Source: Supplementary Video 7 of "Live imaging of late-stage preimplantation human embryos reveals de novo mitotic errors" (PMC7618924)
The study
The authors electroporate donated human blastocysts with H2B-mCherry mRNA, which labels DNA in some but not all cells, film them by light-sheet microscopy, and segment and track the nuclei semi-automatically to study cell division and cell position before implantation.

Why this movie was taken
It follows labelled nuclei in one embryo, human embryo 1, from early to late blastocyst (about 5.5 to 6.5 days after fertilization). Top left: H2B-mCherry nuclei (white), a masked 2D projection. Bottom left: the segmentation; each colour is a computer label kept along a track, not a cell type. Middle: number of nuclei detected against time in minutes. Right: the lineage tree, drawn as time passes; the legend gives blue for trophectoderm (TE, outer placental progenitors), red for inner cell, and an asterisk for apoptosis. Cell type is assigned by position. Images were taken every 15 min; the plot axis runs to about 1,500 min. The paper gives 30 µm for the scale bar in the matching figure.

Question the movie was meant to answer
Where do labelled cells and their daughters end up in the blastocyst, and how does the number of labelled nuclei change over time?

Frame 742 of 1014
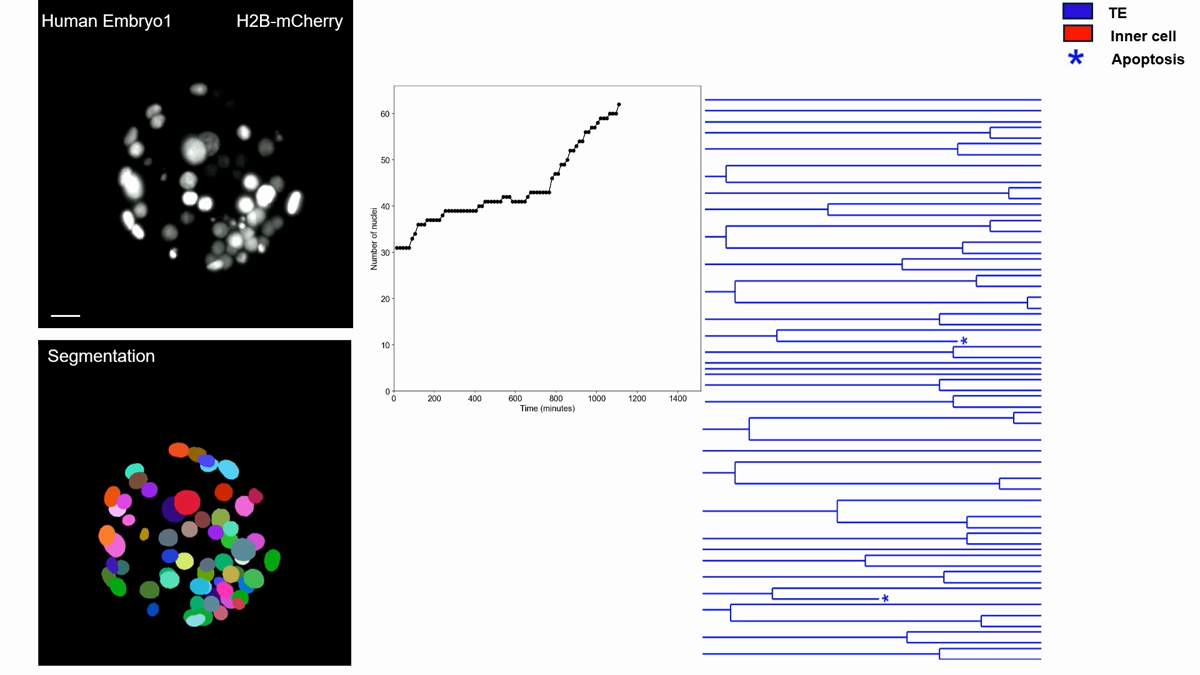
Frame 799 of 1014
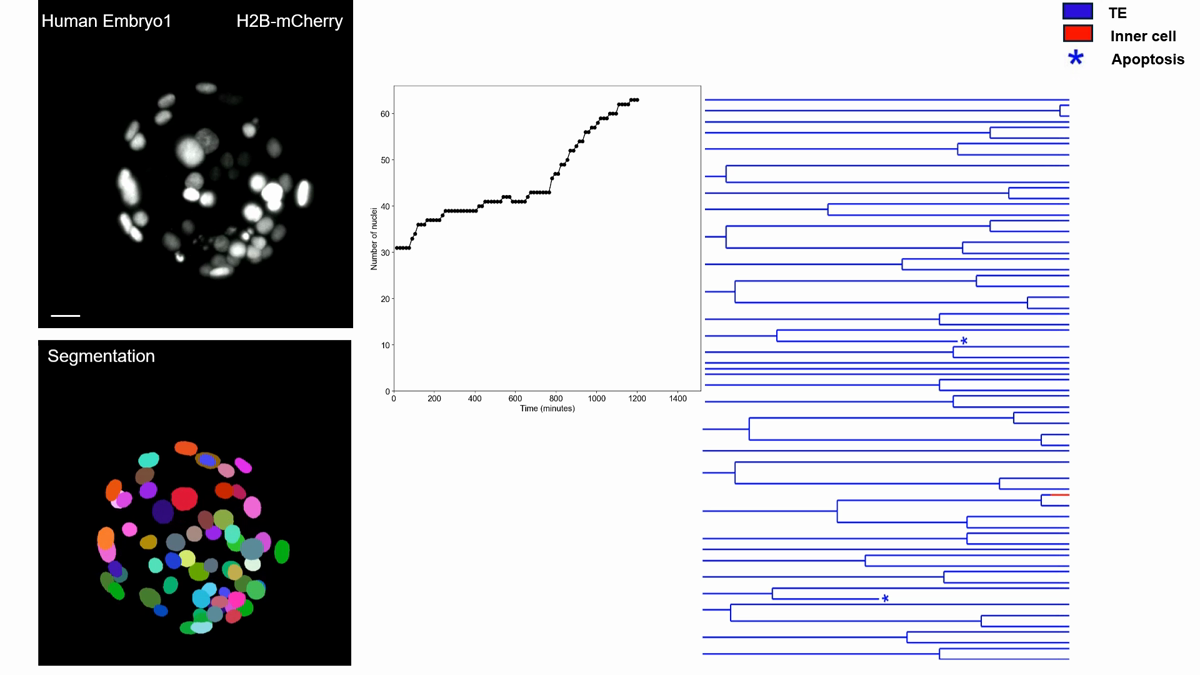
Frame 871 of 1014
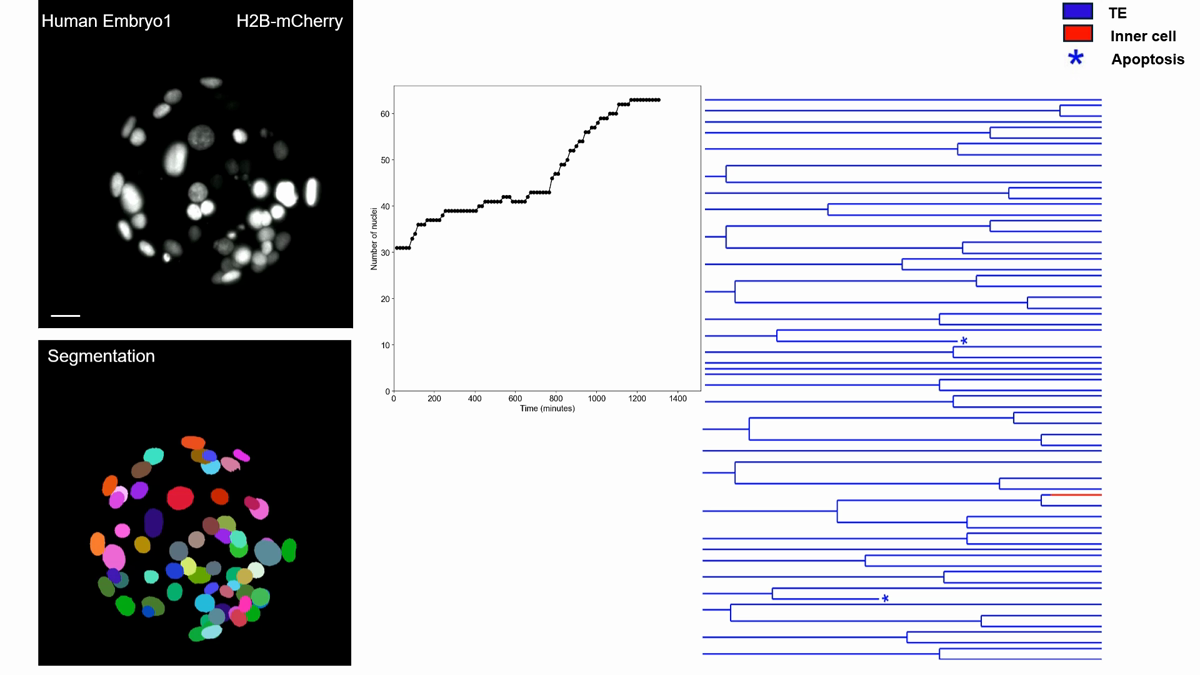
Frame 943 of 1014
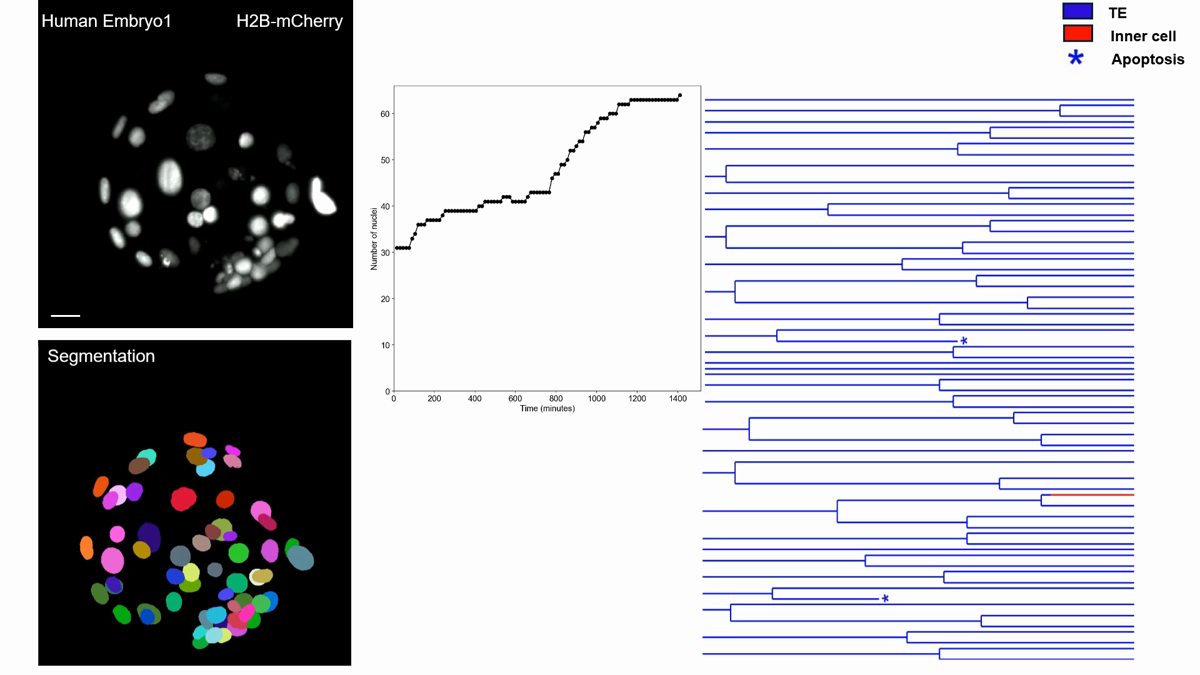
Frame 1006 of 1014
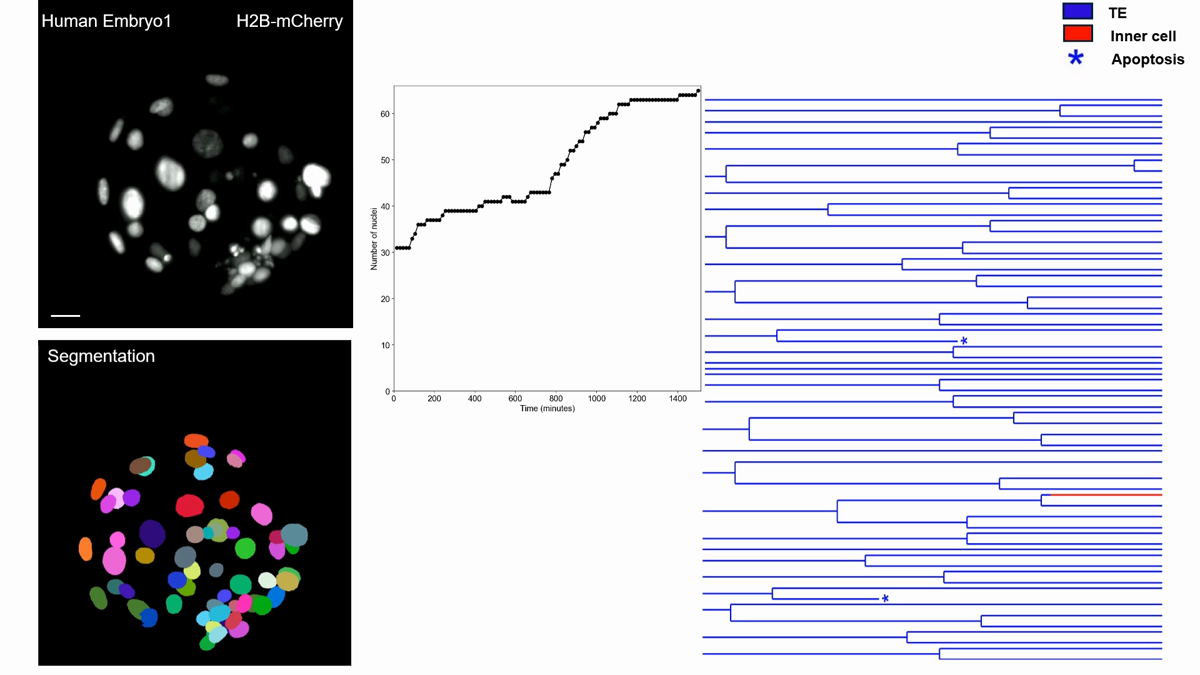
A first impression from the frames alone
A daughter born outside a bulging outer mother moves inward within about 30 min and stays inside. Seen: the mother turns granular, forms a plate near 1,095 min while jutting from the outer edge, and splits near 1,110 min. One daughter still juts outward at 1,125 min, then lies about 17 µm further in at 1,140 min, when its branch becomes inner; it keeps that assignment to the end. Its sister stays outer. Established: inner cells are mostly thought to be set aside earlier, and isolated human trophectoderm cells keep some plasticity. Inference: the cell was probably born outside and then lost its place in the epithelium, by crowding, weak reattachment after mitosis or early extrusion, rather than being placed inside by an inward-directed division. It could also be a cell on its way to dying, since fragments gather in the same region.

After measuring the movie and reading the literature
Outer-born daughter moves in; later track unreliable
In one of about 92 divisions in three human blastocysts, an outer cell divided along the surface and one daughter's nucleus then moved about 15 µm inward, as the authors report, but about two hours later its computer label appears to jump onto a small bright fragment-like body, so this movie does not show that the cell stayed inside.

What could not be tested comes first: the outer face of the cell, its depth in the original volumes, and its fate. Only DNA was filmed and only projections are public here.

The early event holds, once, in about 92 divisions of three embryos. The mother forms a plate and splits at the rim. At 1,095 min, one interval earlier than the first reader's clock, the daughters lie at equal distance from the centre, 87.2 and 87.4 µm, on a line 89 degrees from radial. In this view the division ran along the surface. One daughter still juts out at 1,110 min and at 1,125 min lies about 15 µm further in.

This is not a nucleus simply sinking back after mitosis. The mother sat 8 to 11 µm under the outline for 13 time points before dividing; the daughter settled at 24 to 27 µm for seven, while her sister stayed at 6 to 9 µm. The authors' rotating 3D view keeps the inner spot about 0.2 radii deep. Against this, another rim-born daughter gained as much depth in projection without being called inner, so the 3D view carries the weight. I put real inward movement at about 80%. Crowding, weak reattachment and extrusion remain untested.

The claim that the cell stays inside to the end does not hold. A small bright body nearby carries its own label from 1,110 to 1,230 min. At 1,245 min the daughter's label sits on that body, within 1 px, and the body's former label turns up on another fragment at 1,260 min. The daughter's label then jumps in depth by up to 11 µm per step and ends among debris. A tracking hand-off is the simplest reading; a true convergence in depth is not excluded. The body is not her remains, because both are present together for over an hour. Her fate after about 1,215 min is unknown. The companion movies appear to stop earlier.

The event is not new. The source reports this cell, calls it rare and says it was assumed to remain inside. Its figures could not be opened and the Reporting Summary has no readable text. In mouse, late moves from outside to inside are known and infrequent. What is left is a surface-parallel division before the move, and a caution that the single human case has no secure later track.

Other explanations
1. Track error at the inward step. For: the inner nucleus is hidden under a brighter one. Against: the outer nucleus leaves the rim in raw pixels, and no neighbour visibly takes its place in Video 10. About 15%.
2. Sliding in depth along the curved surface. For: projection, and one other blue-branch daughter has an equal 2D gain. Against: losing 15 µm of a roughly 90 µm radius needs about 50 µm of depth shift in 15 min, and the rotating view keeps the spot 0.2 radii deep. About 10%.
3. Ordinary return of a mitotic nucleus from the surface. Against: the mother sat at 8-11 µm for 13 time points before division and the daughter settled at 24-27 µm. About 5%. A deep nucleus in a cell that keeps a thin outer face is still open, about 20%.
4. Inward-directed division. Against: 89 degrees from radial in 2D; depth tilt untested. About 15%.
5. Daughter dying or extruded. For: debris nearby. Against: the small bright body coexists with her from 1,110 to 1,215 min, so it is not her remains. Her own fate is unseen. About 20%.
6. For the hand-off, a true convergence of nucleus and body with the label correct. For: curated by an expert, 3D not available. Against: two labels shift together within two time points. About 15-20%.

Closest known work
PMC7618924 (opened; source): the same cell and event. Left over: the tangential 2D axis, the depth comparison with the mother, and the label hand-off.
PMC13641924 (opened; nearest other paper; mouse, dated 2026): 23 internalizations in 16 control embryos by asymmetric division or apical constriction, infrequent after the 32-cell stage. Same: late outer-to-inner moves near division. Differs: mouse, membrane label.
PMC4034423 (opened; mouse, 8- to 32-cell): similar division angles can give very different inside or outside outcomes. Earlier stage.
PMC10226985 (search abstract only): apical contractility and inner position in mouse and human embryos.
The source cites a recent study of late human trophectoderm multilayering (refs 59, 60). Searches did not find it, so it is a lead only.

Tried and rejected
- One-time-point lag between panels, suspected at f739: rejected.
- Plain mitotic rebound: rejected by comparison with the mother's interphase depth.
- 2D depth gain as a specific sign of internalization: rejected, 1 of the 14 other rim-born labels matches it.
- Bright body as the daughter's remains: rejected, both coexist 1,110-1,215 min.
- Daughter's chromatin state after the move: unreadable under a brighter nucleus.
- Automatic tracking of the body after 1,245 min: failed.
- Videos 10 and 11 as proof of persistence: Video 11 changes only ten times and Video 10's final view is stamped 10, so both appear to end near 1,200 min, before the hand-off.

